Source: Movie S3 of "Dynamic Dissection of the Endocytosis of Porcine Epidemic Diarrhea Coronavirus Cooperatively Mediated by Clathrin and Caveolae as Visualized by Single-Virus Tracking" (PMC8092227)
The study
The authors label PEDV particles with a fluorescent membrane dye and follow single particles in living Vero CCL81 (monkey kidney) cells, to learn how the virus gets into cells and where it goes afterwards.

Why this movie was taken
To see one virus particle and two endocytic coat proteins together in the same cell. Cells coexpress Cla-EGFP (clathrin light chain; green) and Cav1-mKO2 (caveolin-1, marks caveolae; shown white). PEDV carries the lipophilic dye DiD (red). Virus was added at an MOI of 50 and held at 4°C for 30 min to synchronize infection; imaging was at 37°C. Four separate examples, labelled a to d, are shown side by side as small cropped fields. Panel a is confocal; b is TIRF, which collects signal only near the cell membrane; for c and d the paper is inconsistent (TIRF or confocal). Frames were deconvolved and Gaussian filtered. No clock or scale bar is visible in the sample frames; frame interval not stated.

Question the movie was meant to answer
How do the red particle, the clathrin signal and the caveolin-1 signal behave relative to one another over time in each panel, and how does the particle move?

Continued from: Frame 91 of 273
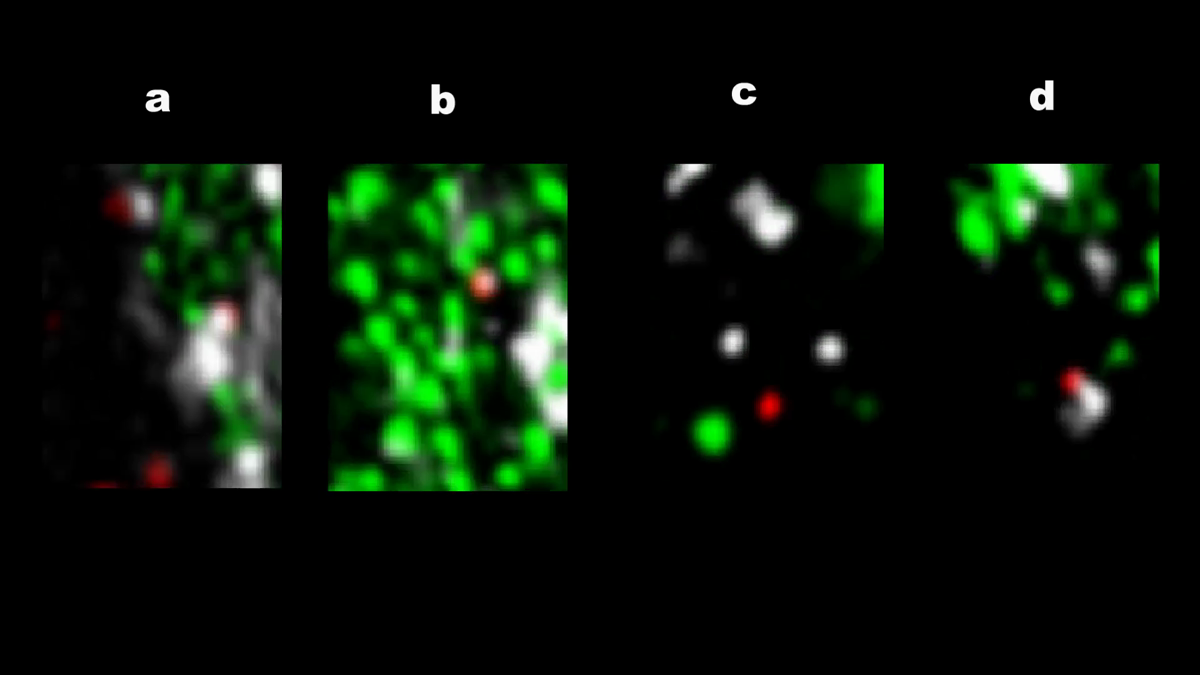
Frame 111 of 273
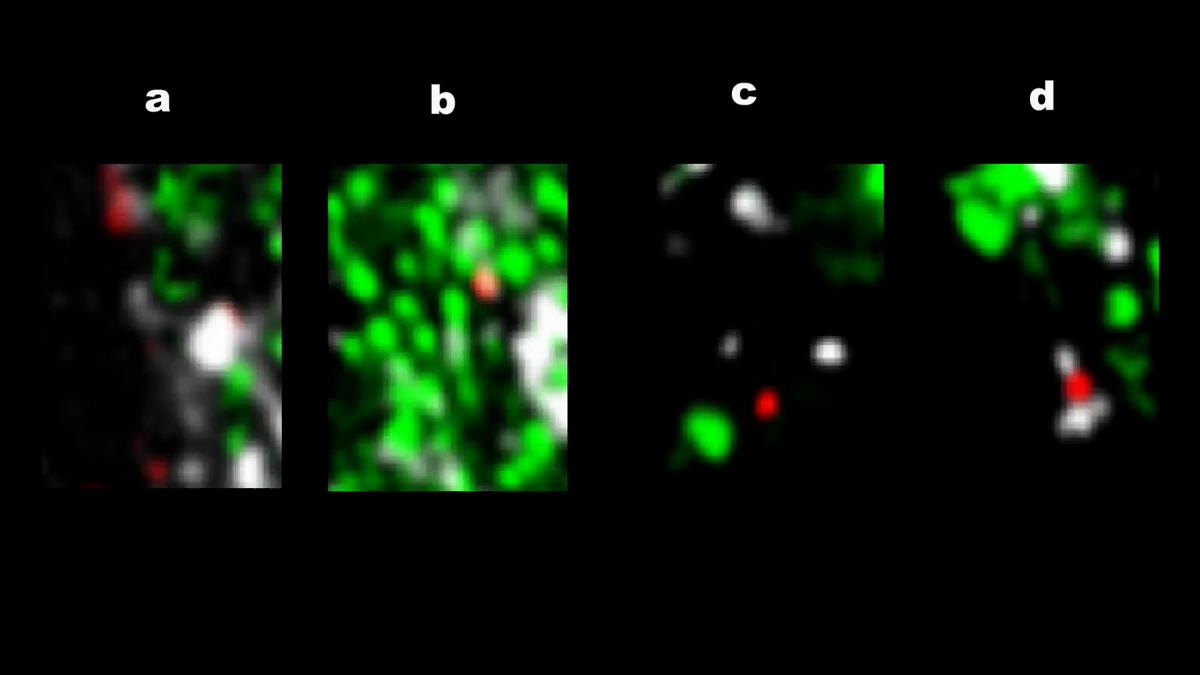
In a, the virus and its caveolin-1 are drawn more closely into the large caveolin-1-rich body. The narrow connection seen earlier shortens into one compact mass, leaving DiD as a thin rim that shifts along the edge but never detaches. This body has now stayed in contact throughout the interval, unlike its earlier brief approach, so docking or early fusion is likelier, though stacking remains possible. Clathrin pieces briefly skirt the body and then draw away, again making clathrin the less steady partner.

In d, the virus alternates between partial masking and clear exposure as its caveolin-1 body changes shape, then ends in a gap between that body and a small caveolin-1 spot on its opposite side, with almost no caveolin-1 signal on the particle itself. The virus was therefore sitting against the body rather than being coated through and through, and the caveolin-1 overlap it had shown came largely from its neighbours; movement between colour exposures could exaggerate the gap.

In b, the anchored virus gains some clathrin midway and loses it again, ending with more caveolin-1, within its earlier fluctuations. In c, it remains bare and nearly still while the nearby clathrin structure enlarges and a caveolin-1 spot fades.

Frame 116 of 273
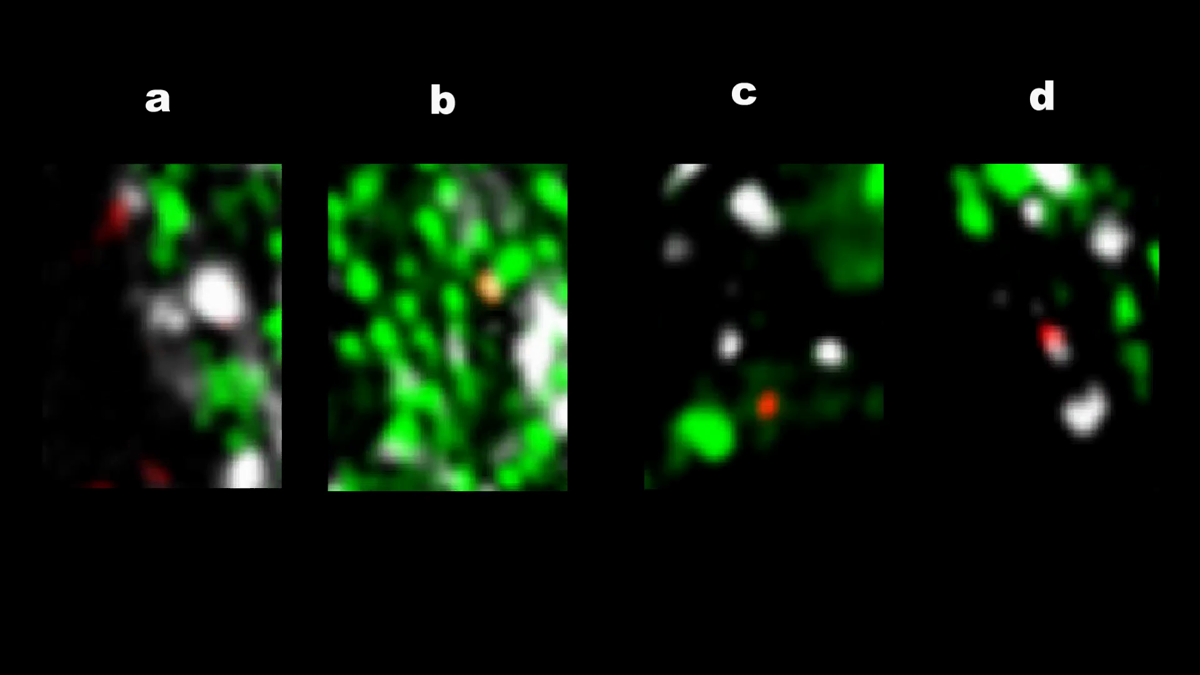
In d, the virus has left the large caveolin-1 body it was docked to and now lies clearly apart from it, overlapped by a small caveolin-1 spot. The body stays behind largely intact, so the virus was tethered or closely stacked there rather than absorbed. Because the particle was almost free of caveolin-1 a moment ago, this caveolin-1 is probably the small spot that had touched its far side; a fragment drawn off the body is also possible. The virus now leads and caveolin-1 trails, so the pair has turned or exchanged places. The step covers more than two virus-spot widths, and a move this large after so much local jitter suggests a caveolar carrier released for transport, probably along the cytoskeleton.

In a, the caveolin-1 body shifts away from the clathrin cluster, with only a faint DiD rim now on its opposite edge. Shared movement would support attachment, but the virus is so masked that its identity is less secure.

In b, the anchored virus gains clathrin overlap again, within earlier fluctuations. In c, it picks up slight clathrin signal as diffuse haze returns around it, so no discrete coat is shown.

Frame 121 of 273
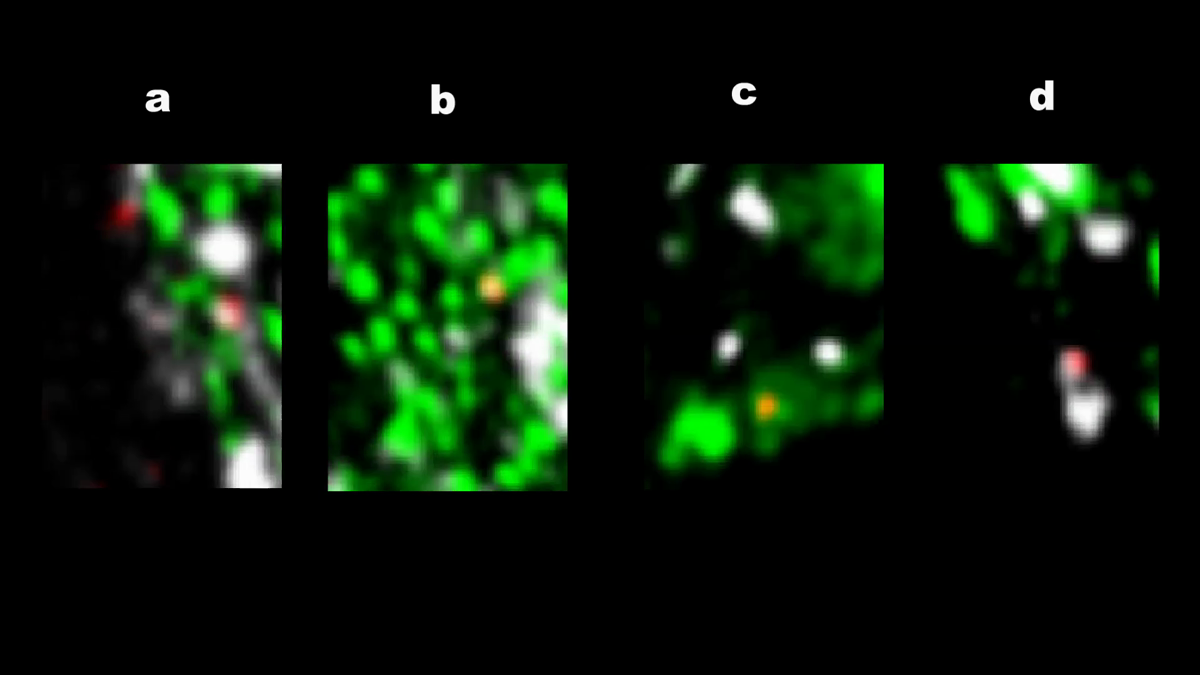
In a, the virus has come away from the large caveolin-1 body and keeps a small caveolin-1 spot of its own. The body moves off intact while the virus, masked a moment ago, stands clear beside it with DiD on one flank of a pale caveolin-1-rich spot. The two were therefore probably docked or stacked, and my leaning toward early fusion was too strong. As in d earlier, caveolin-1 stays with the particle after separation, as expected for a caveolar carrier that touches larger compartments without merging. Clathrin pieces lie close by, but any on the virus is minor.

In d, the virus turns back and rejoins the caveolin-1 body through a short caveolin-1 neck, with DiD at the outer tip. This reversal weakens my suggestion of release for transport and favours a tethered, back-and-forth carrier.

In c, the still virus gains more clathrin overlap, but the surrounding haze brightens too, so a pit remains unproven. In b, the virus stays anchored with mixed overlap.

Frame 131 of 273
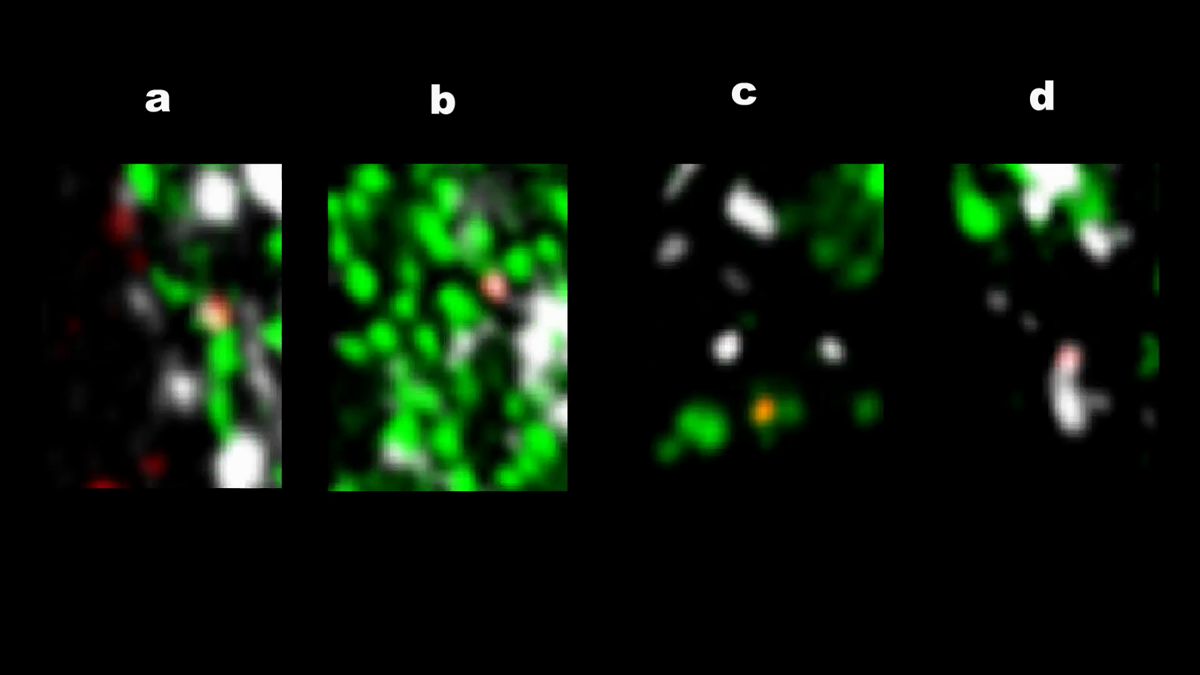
In c, clathrin now looks more genuinely associated with the virus. The surrounding haze clears and the larger clathrin structure shrinks, yet the virus stays still and keeps its clathrin overlap, with a small discrete patch at its side. Haze alone, which I had invoked earlier, explains this less well. A pit forming beneath the virus is possible, but the overlap must last and then be lost to suggest uncoating.

In a, the caveolin-1 body draws farther away while the virus keeps its own caveolin-1 spot. Clathrin beside it condenses into a strand whose end meets the virus, restoring a triple overlap much like the earlier strand contact, so clathrin is probably a recurring neighbour.

In d, the virus first sits out on its small caveolin-1 spot, then the body becomes an elongated, tubule-like form with the virus at its tip, supporting continued tethering. In b, the anchored virus loses clathrin overlap and then regains a caveolin-1-like one, again within earlier fluctuations.

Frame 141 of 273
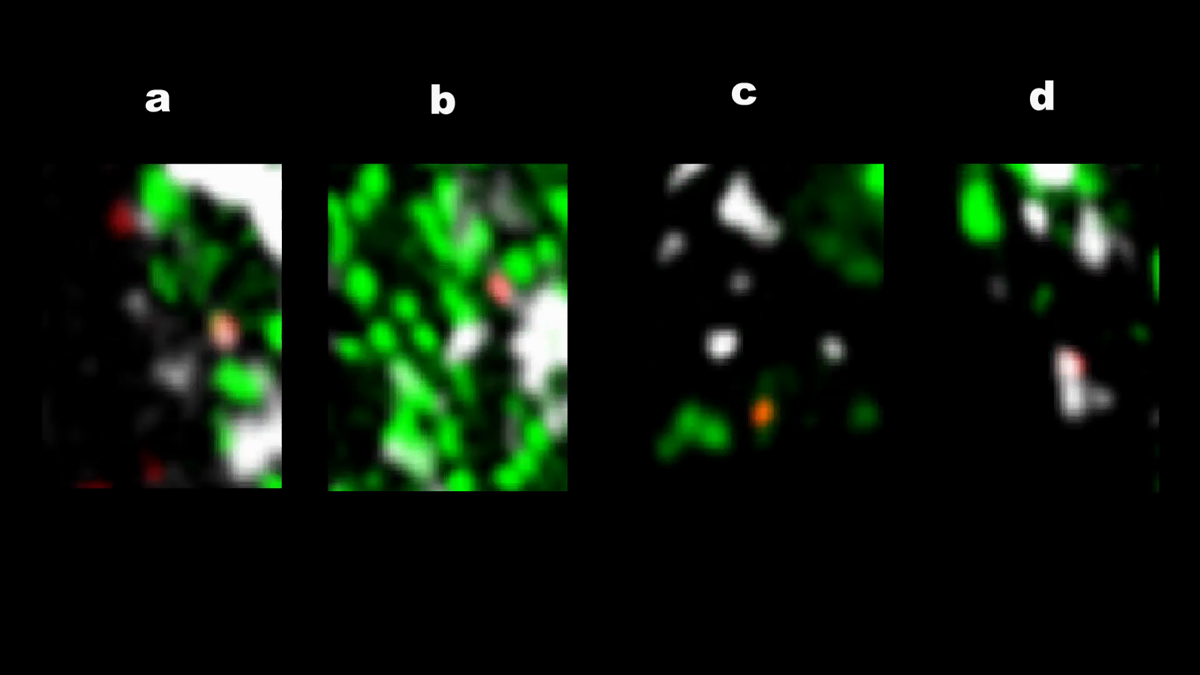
In a, the virus appears to carry some clathrin of its own, which corrects my view that its overlap comes mainly from a recurring neighbour. The strand touching it pulls back into a separate compact clathrin structure, yet the virus spot becomes richer in both clathrin and caveolin-1, with DiD pushed to one edge. Most of that clathrin signal then fades, leaving the virus mainly with caveolin-1. Uncoating could do this, but clathrin has come and gone here before, so a fluctuating mixed site remains likelier.

In c, clathrin overlap on the still virus weakens as the discrete patch beside it disperses. This may be the start of coat loss or an abortive pit, and the drop is still too small to choose.

In d, the tubule-like caveolin-1 body shortens and the virus moves from its tip to its flank without detaching, so tethering holds. In b, the virus stays anchored, with caveolin-1 overlap slightly lower, within earlier fluctuations.

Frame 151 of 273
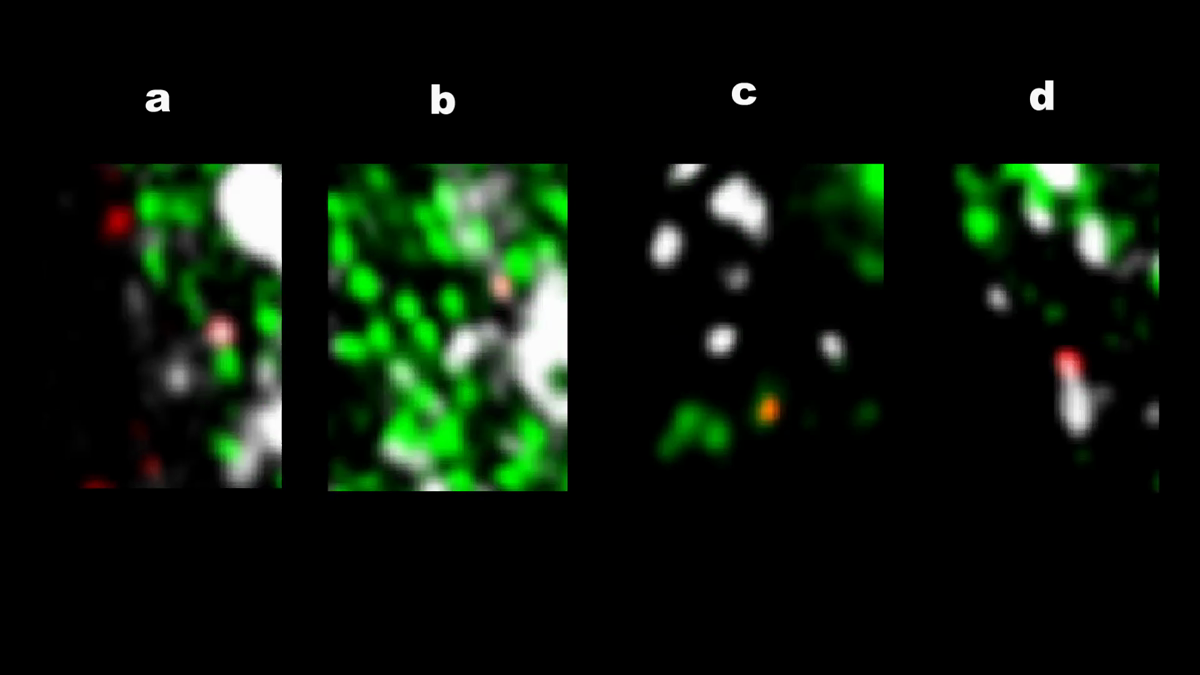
In c, clathrin overlap on the virus recovers and persists as the particle creeps slightly along the membrane, so the weakening I noted last time was not the start of coat loss. A small clathrin cap stays against one side while the surrounding haze remains low. Clathrin that shifts along with the virus makes a real coat or pit more likely, though the movement is small and no uncoating is seen.

In a, clathrin becomes a neighbour again: a thin strand touches the virus, then a compact clathrin spot abuts its other side. Meanwhile caveolin-1, first offset from DiD, ends centred on it, strengthening caveolin-1 as the steadier partner.

In d, the virus moves out from the flank on a small caveolin-1 spot joined to the body by a narrow neck, then sits at the tip of the re-elongated body, DiD more exposed. This repeats its earlier tethered back-and-forth. In b, the virus stays anchored with a paler, more caveolin-1-like overlap, within earlier fluctuations.

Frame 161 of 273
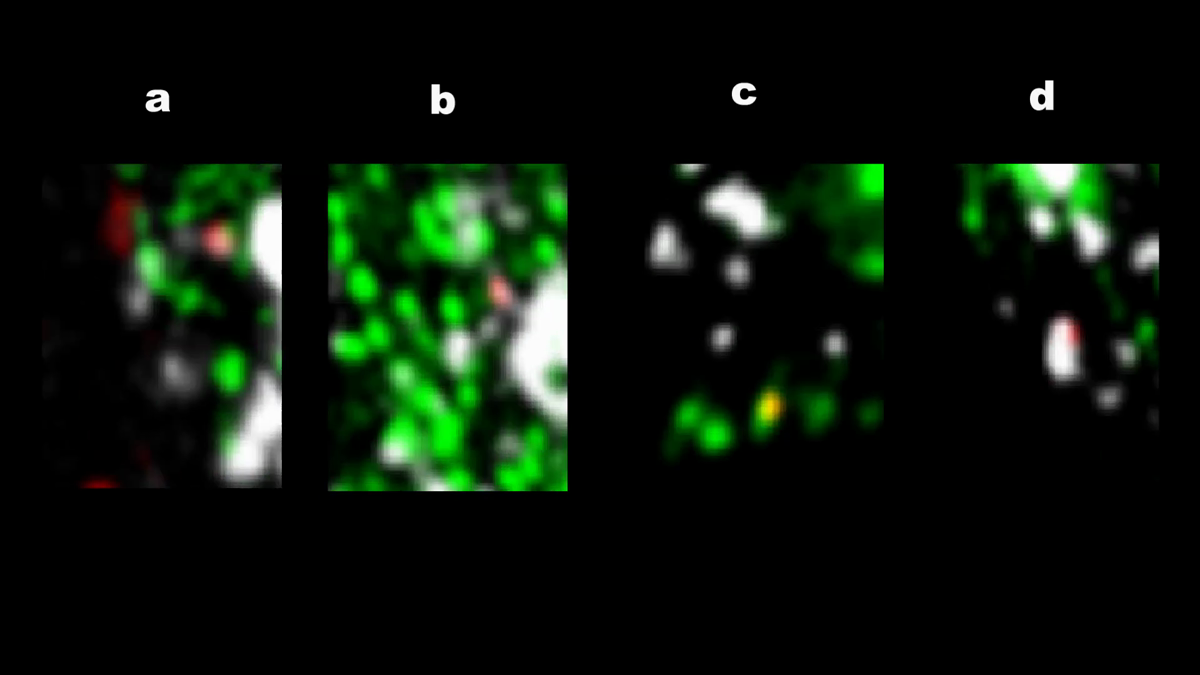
In a, the virus breaks from its local jitter and travels with its caveolin-1, leaving clathrin behind. Its two successive steps run in much the same direction, about two and then nearly three virus-spot widths, while the compact clathrin spot it abutted stays almost in place. DiD and caveolin-1 remain together throughout, so a caveolin-1-bearing carrier, probably pulled along the cytoskeleton, fits better than the fluctuating mixed site I proposed; two steps alone cannot establish motor-driven transport. Its path runs beside a large caveolin-1 body without merging. A small clathrin edge appears at the end, probably from clathrin around its new position, though a little attached coat is possible.

In d, the virus and its large caveolin-1 body move together, by about two spot widths, as the body compacts and the virus passes from its tip to its opposite upper flank. Shared movement of this size favours a real physical tie over chance stacking.

In c, clathrin overlap rises sharply late in the interval while the virus stays still. Neighbouring clathrin also brightens, so growth of its own coat is plausible but only partly separable from background. In b, the anchored virus loses some pale coat overlap, then partly regains it, as before.

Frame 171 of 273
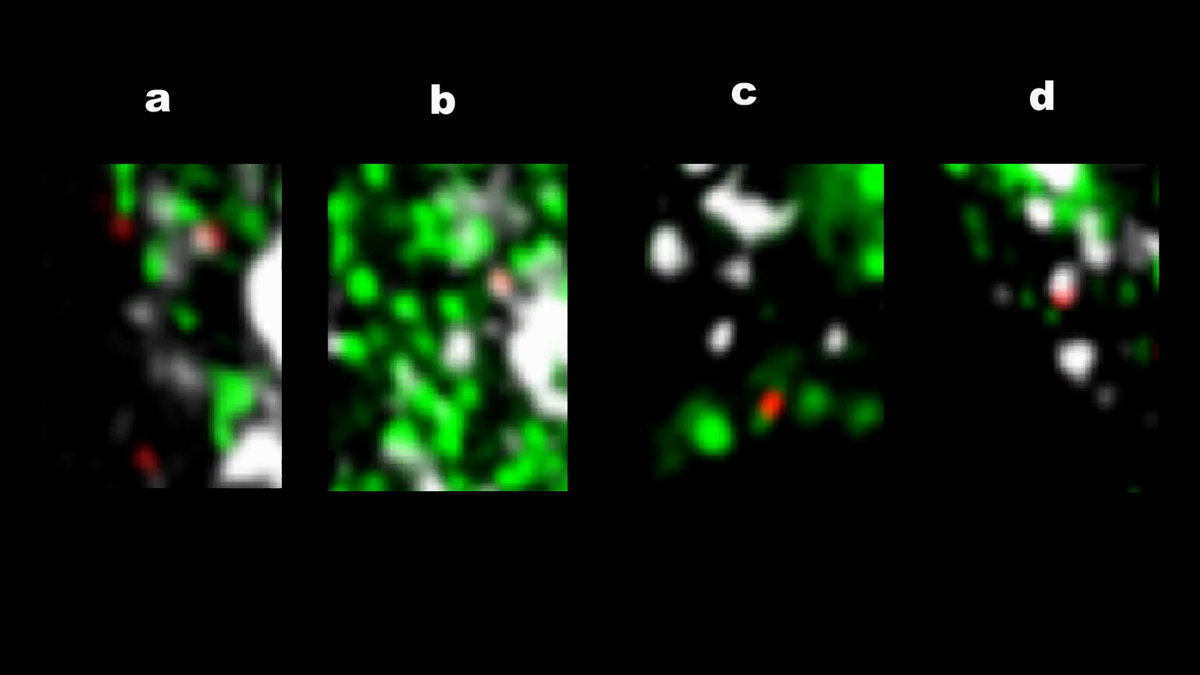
In d, the virus detaches from the large caveolin-1 body for a second time, taking caveolin-1 with it. It first moves from the body's flank onto a small caveolin-1 spot at its stretched tip, then the pair moves clear while the body compacts and stays behind. Caveolin-1 now leads and DiD faces the body, so the carrier has probably turned. A pulled-out carrier breaking away fits, but the first separation reversed.

In c, clathrin holds on the virus through mid-interval, then drops sharply, leaving mainly DiD with a clathrin fringe. The virus does not move, and neighbouring clathrin structures remain bright, so fading haze explains only part of the loss. Uncoating after pit closure is plausible, but an abortive pit would look the same.

In a, the directed run has stopped. The virus keeps caveolin-1 while its clathrin edge disappears, supporting local clathrin rather than attached coat; another clathrin piece later abuts it. In b, the virus stays anchored, with overlap slightly paler.

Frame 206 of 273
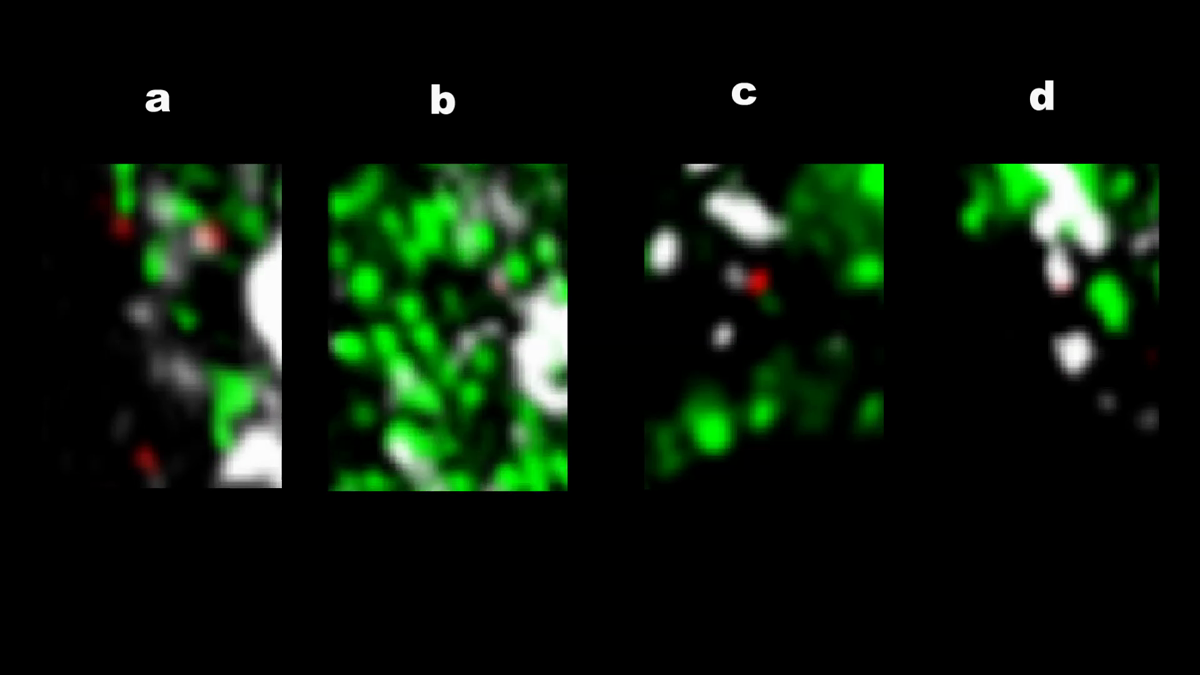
In c, the virus leaves its clathrin site soon after losing most of its clathrin signal. It jumps about six spot widths in a single step and its DiD dims somewhat; the path is not seen, but no other particle is visible in the field. In pig intestinal cells, tracked PEDV likewise recruits a coat while confined and then moves off directionally (PMC12233901), so uptake in a clathrin-derived vesicle is plausible. Yet once the virus has gone, clathrin is bright again at the vacated spot. The clathrin structure may therefore have been left behind, or a new pit formed at a hotspot, so departure from an abandoned pit stays open. The virus ends beside a caveolin-1 spot that was already there, which is contact, not recruitment.

In d, the virus and caveolin-1 first move farther from the old body and into a caveolin-1- and clathrin-rich cluster. It then draws about halfway back, ending with faint DiD at the tip of a caveolin-1 projection from the cluster. It does not rejoin the old body, so docking to a new partner is likely, but the dim DiD makes its final position less secure. A nearby clathrin structure does not reach it.

In b, a brief displaced, clathrin-rich overlap reverses, then DiD fades at the original site. Bleaching or movement out of the TIRF layer could explain this; caveolin-1 there is too moderate to mask it.

The clips of a, c and d have all stopped by the end of this interval, a throughout and c directly after its jump.

